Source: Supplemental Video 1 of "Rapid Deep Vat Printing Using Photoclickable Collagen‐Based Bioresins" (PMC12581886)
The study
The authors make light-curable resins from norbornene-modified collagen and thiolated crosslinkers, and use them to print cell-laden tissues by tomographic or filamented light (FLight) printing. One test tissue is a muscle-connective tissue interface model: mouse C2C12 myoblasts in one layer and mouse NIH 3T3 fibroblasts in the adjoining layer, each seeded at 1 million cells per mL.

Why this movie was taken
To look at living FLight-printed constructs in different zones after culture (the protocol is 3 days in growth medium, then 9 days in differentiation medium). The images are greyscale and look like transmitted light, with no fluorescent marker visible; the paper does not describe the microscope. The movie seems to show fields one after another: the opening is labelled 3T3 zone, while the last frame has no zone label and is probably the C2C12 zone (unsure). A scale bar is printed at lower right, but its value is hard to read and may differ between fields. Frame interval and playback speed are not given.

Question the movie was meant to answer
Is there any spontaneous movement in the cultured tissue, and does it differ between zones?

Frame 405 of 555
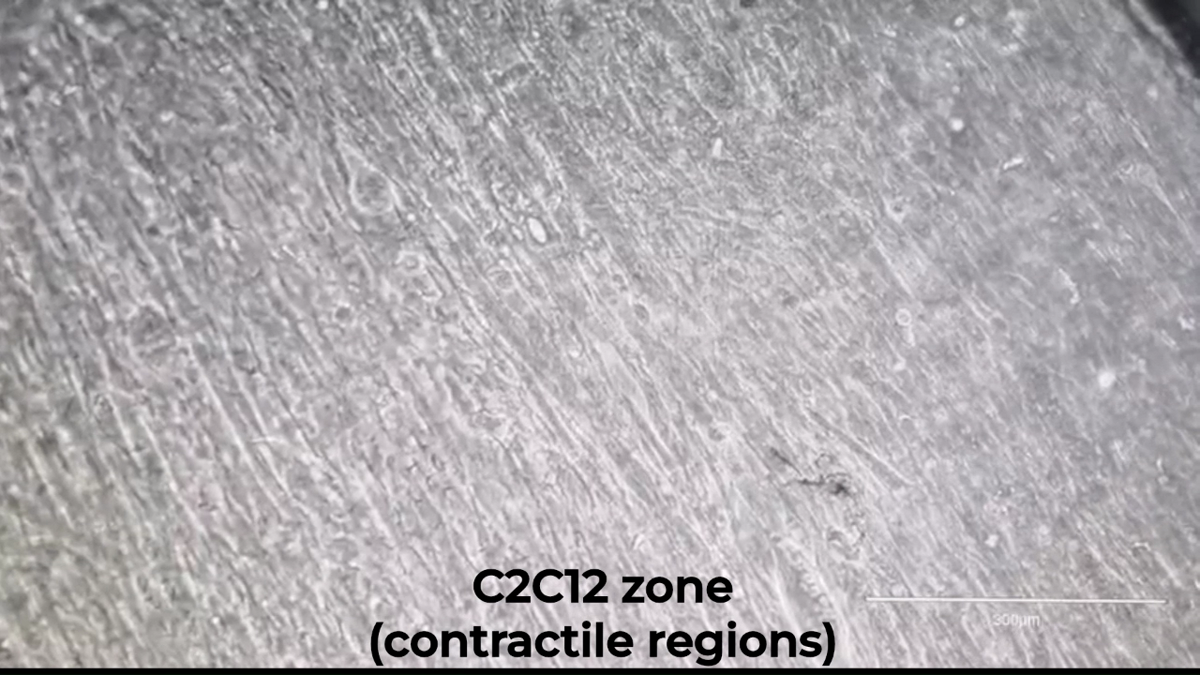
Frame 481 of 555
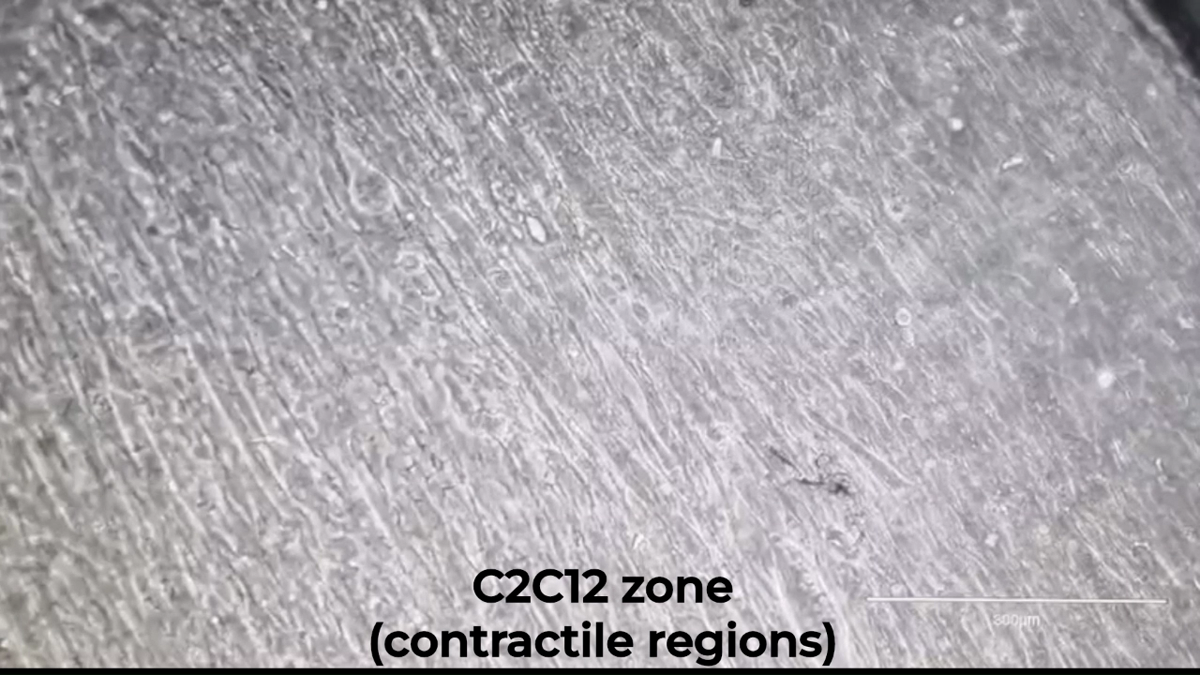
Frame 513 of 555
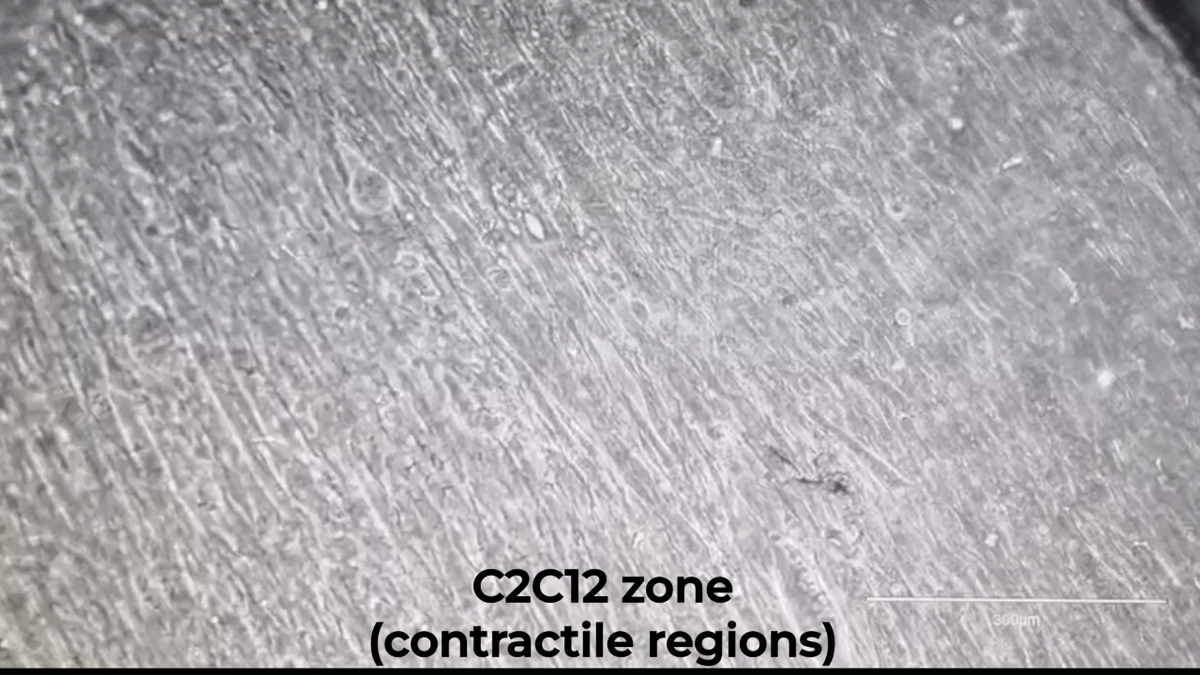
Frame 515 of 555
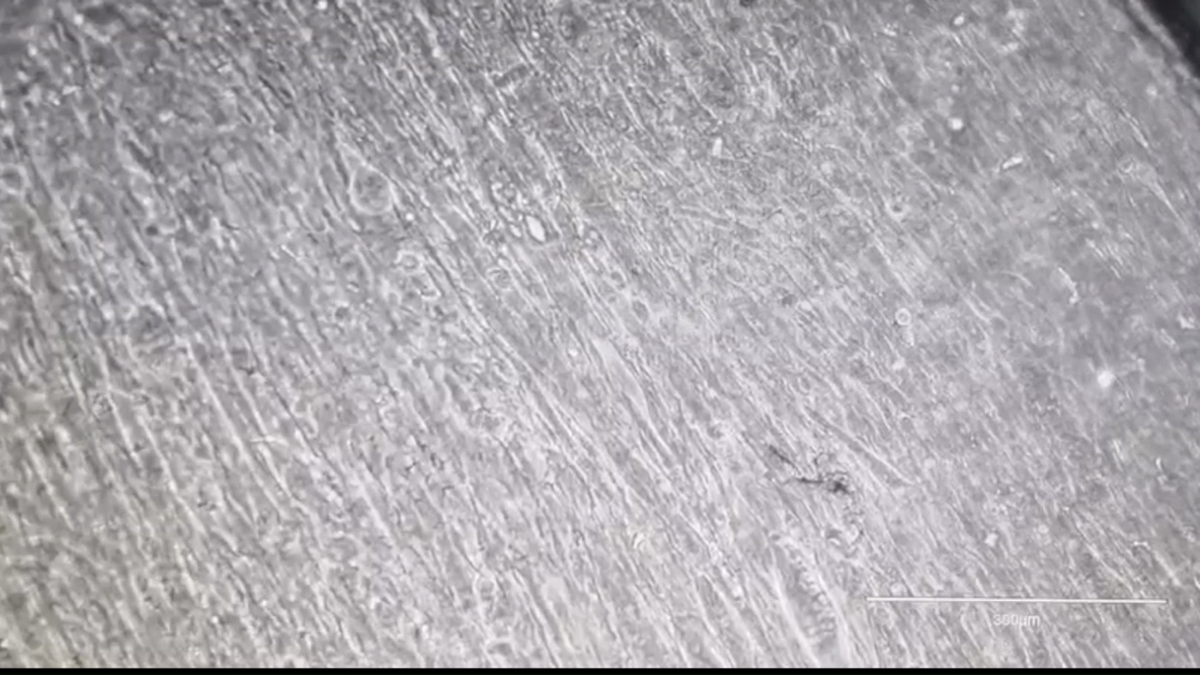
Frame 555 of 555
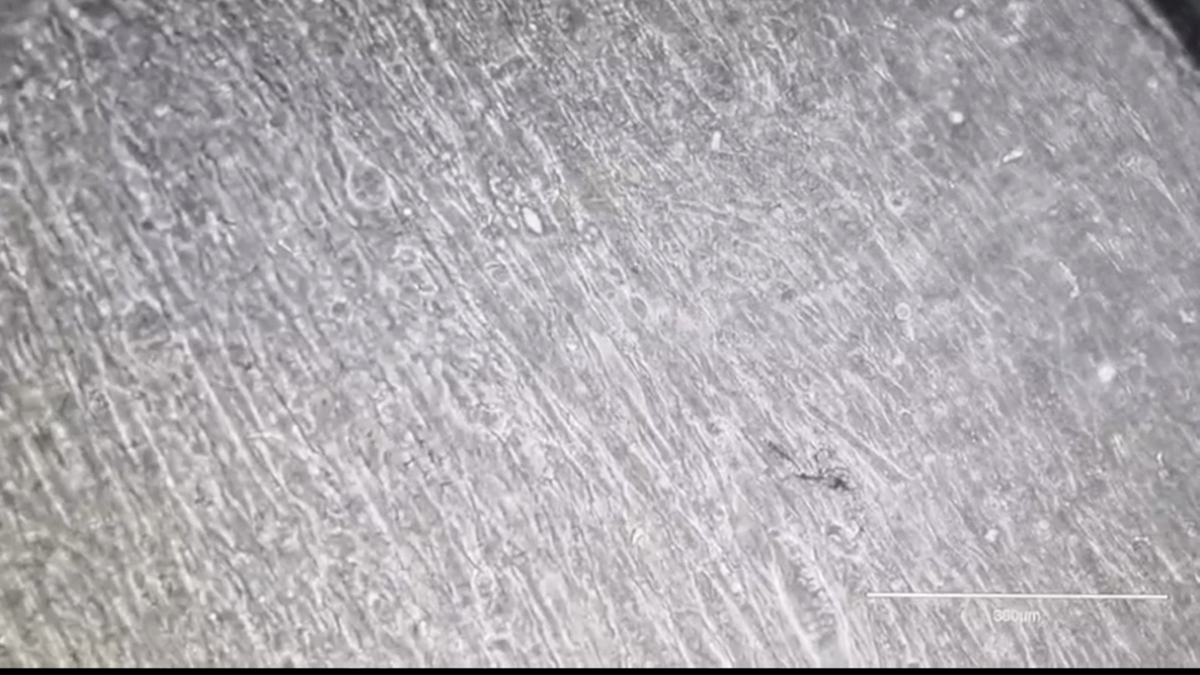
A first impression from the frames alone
A previously quiet band starts during jostling, speeds up, then levels off at a steady rate. From the note timings, the second band's gaps run 30, 19, 14, 12, 9, 10, 11, 10, 11 and 12 frames. It shows almost no pulses of its own before frame 408, accelerates over about five beats and then holds near 10-12 frames, perhaps slowing slightly. The onset falls within a period (about frames 393-438) when the whole view jerks sideways by 1 to 4 µm. Stretch-activated depolarisation followed by rising calcium load could produce such a warm-up to a plateau, but no reporter supports it and a single onset may coincide with the jostle by chance.

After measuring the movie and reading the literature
A silent muscle strip starts beating, then quickens
In one printed muscle tissue, one strip of muscle cells that had been still beside a beating neighbour began twitching at full strength, sped up about threefold over five beats and then held a near-steady pace; it started while the sample was being nudged, but nothing shows that the nudge caused it.

What cannot be tested comes first: this is one onset, in one of two beating strips, in one movie. Cause and mechanism are open.

The movie shows a printed C2C12 muscle layer in transmitted light. Two long strips, probably myotubes or thin bundles, shorten toward a point along their own length. The first beats throughout the C2C12 field. The second, passing the bright oval cell, lies still beside it: before frame 400 it moves by 0.07 px SD, and at 9 of 9 neighbour beats checked it is pulled by at most 0.36 px. At frame 408 it twitches with a 5 px shortening, mid-ranked among its 11 beats. Its gaps fall from 30 to 19, 14, 12 and 9 frames and then stay at 9-12. The first reader's observation is right, and its stated refutation, small earlier beats, fails. The shorter the gap, the less completely the strip relaxes and the smaller the twitch, as expected of a twitch muscle driven faster.

The sample did move. The burned-in scale bar stays still while the tissue shifts by up to 3-4 px between frames 394 and 435, so the specimen or stage moved. Did that start the strip? Against: a far larger pan and refocus, over by about frame 270, was followed by some 135 silent frames; the strip was not measurably stretched before its first twitch; and the hardest shaking, 415-432, falls in its longest pause. For: the first twitch follows the first jerk by about 12 frames, although a random onset would fall inside the movement about one time in six.

The neighbour complicates matters. Its gaps lengthen from 11-13 to 15-19 frames while the sample is still, its longest gap spans the second strip's onset, and it quickens to 15-16 frames after frame 470. Some slow shared influence, or sensitivity to movement, therefore cannot be excluded. An apparent 3:2 ratio late on is not beyond chance.

The likeliest account, about 60%, is a myotube that begins a firing bout unprompted and warms up to its pace. Action potentials and calcium loading are inferred.

The paper uses the video only to say that C2C12 regions contract and 3T3 regions do not. The nearest paper opened reports irregular spontaneous contraction with calcium peaks in light-printed muscle; myotube bursts are also known. No printed account of this full-strength start with a warm-up turned up in ten searches. The deciding test is repeated, timed taps on silent strips, with untouched controls, calcium imaging and a stretch-channel blocker.

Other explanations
1. Mechanical trigger or sensitisation (stretch-activated depolarisation), about 25%.
For: timing; B1 beats fast after the pan, slows when still and quickens after the jostle, though the last change comes about 35 frames late. Piezo1 activation makes calcium oscillate in mouse myotubes (PMC9286833).
Against: no local stretch before beat 1; larger pan without effect on B2; no beat in the heaviest shaking. Those oscillations were 0.03-0.40 Hz and drug-induced.
2. Shared cause such as medium, temperature or handling change, about 10%.
For: sample was handled; both bands later run faster.
Against: B1 did not quicken at onset; its gap there was its longest.
3. Recruitment or entrainment by B1, about 4%.
For: late interval ratio 1.51.
Against: 8 B1 beats fall a mean 2.7 frames from a B2 beat; the late subset is not closer than surrogates (p=0.11); B2 beat 1 falls between B1 beats.
4. Focus, registration or compression artefact, below 1%.
Against: B2 contracts toward its own node from both ends by 1-3 px; control patches stay within about 0.5 px; B1 is a positive control.

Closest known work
Nearest: PMC12510276 (passages opened). FLight mini-muscles from primary myoblasts contract spontaneously with 'irregular frequency' and matching calcium peaks. Same: unpaced, irregular contraction in FLight tissue. Left as new: the beat-by-beat record of one strip going from silence to full-size twitches with a threefold warm-up.
PMC12677601 (passages opened): G-FLight muscle, spontaneous and paced contraction; no onset described in passages read.
PMC5095645 (passages opened): cultured rat myotubes fire spontaneous action potentials and concomitant bursts; no warm-up or mechanical trigger in passages read.
PMC7411013 (passages opened): spontaneous C2C12 contraction after about 10 days on gelatin; no rates in passages read.
PMC9286833 (passages opened): Yoda1 gives gadolinium-blocked calcium oscillations in about 35% of myotubes (n=34).
PMC8365838 (review on stretched myotubes): search result only, not opened.

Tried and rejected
- Small early B2 beats (the first reader's refutation): not found.
- Jostle as camera shake: rejected, scale bar is fixed.
- Stretch of B2 before beat 1: not found beyond quiet range.
- Rolling-shutter skew: no correlation with x velocity (r=0.02). Apparent whole-field shear of up to about 0.1% in the jostle remains unexplained.
- 3:2 locking: p=0.11, unsupported.
- B2 in the earlier field (198-223): no clear beat at two distal points, but one is at the image edge and noise is about 0.2 px, so weak. B1's lower end beats there at about 207 and 219.
- My first draft said B1's rhythm was unaffected and within its recent range across B2's onset; the check in a check does not support that and it is withdrawn.
- Rate in Hz not given: frame interval and playback speed are unknown.

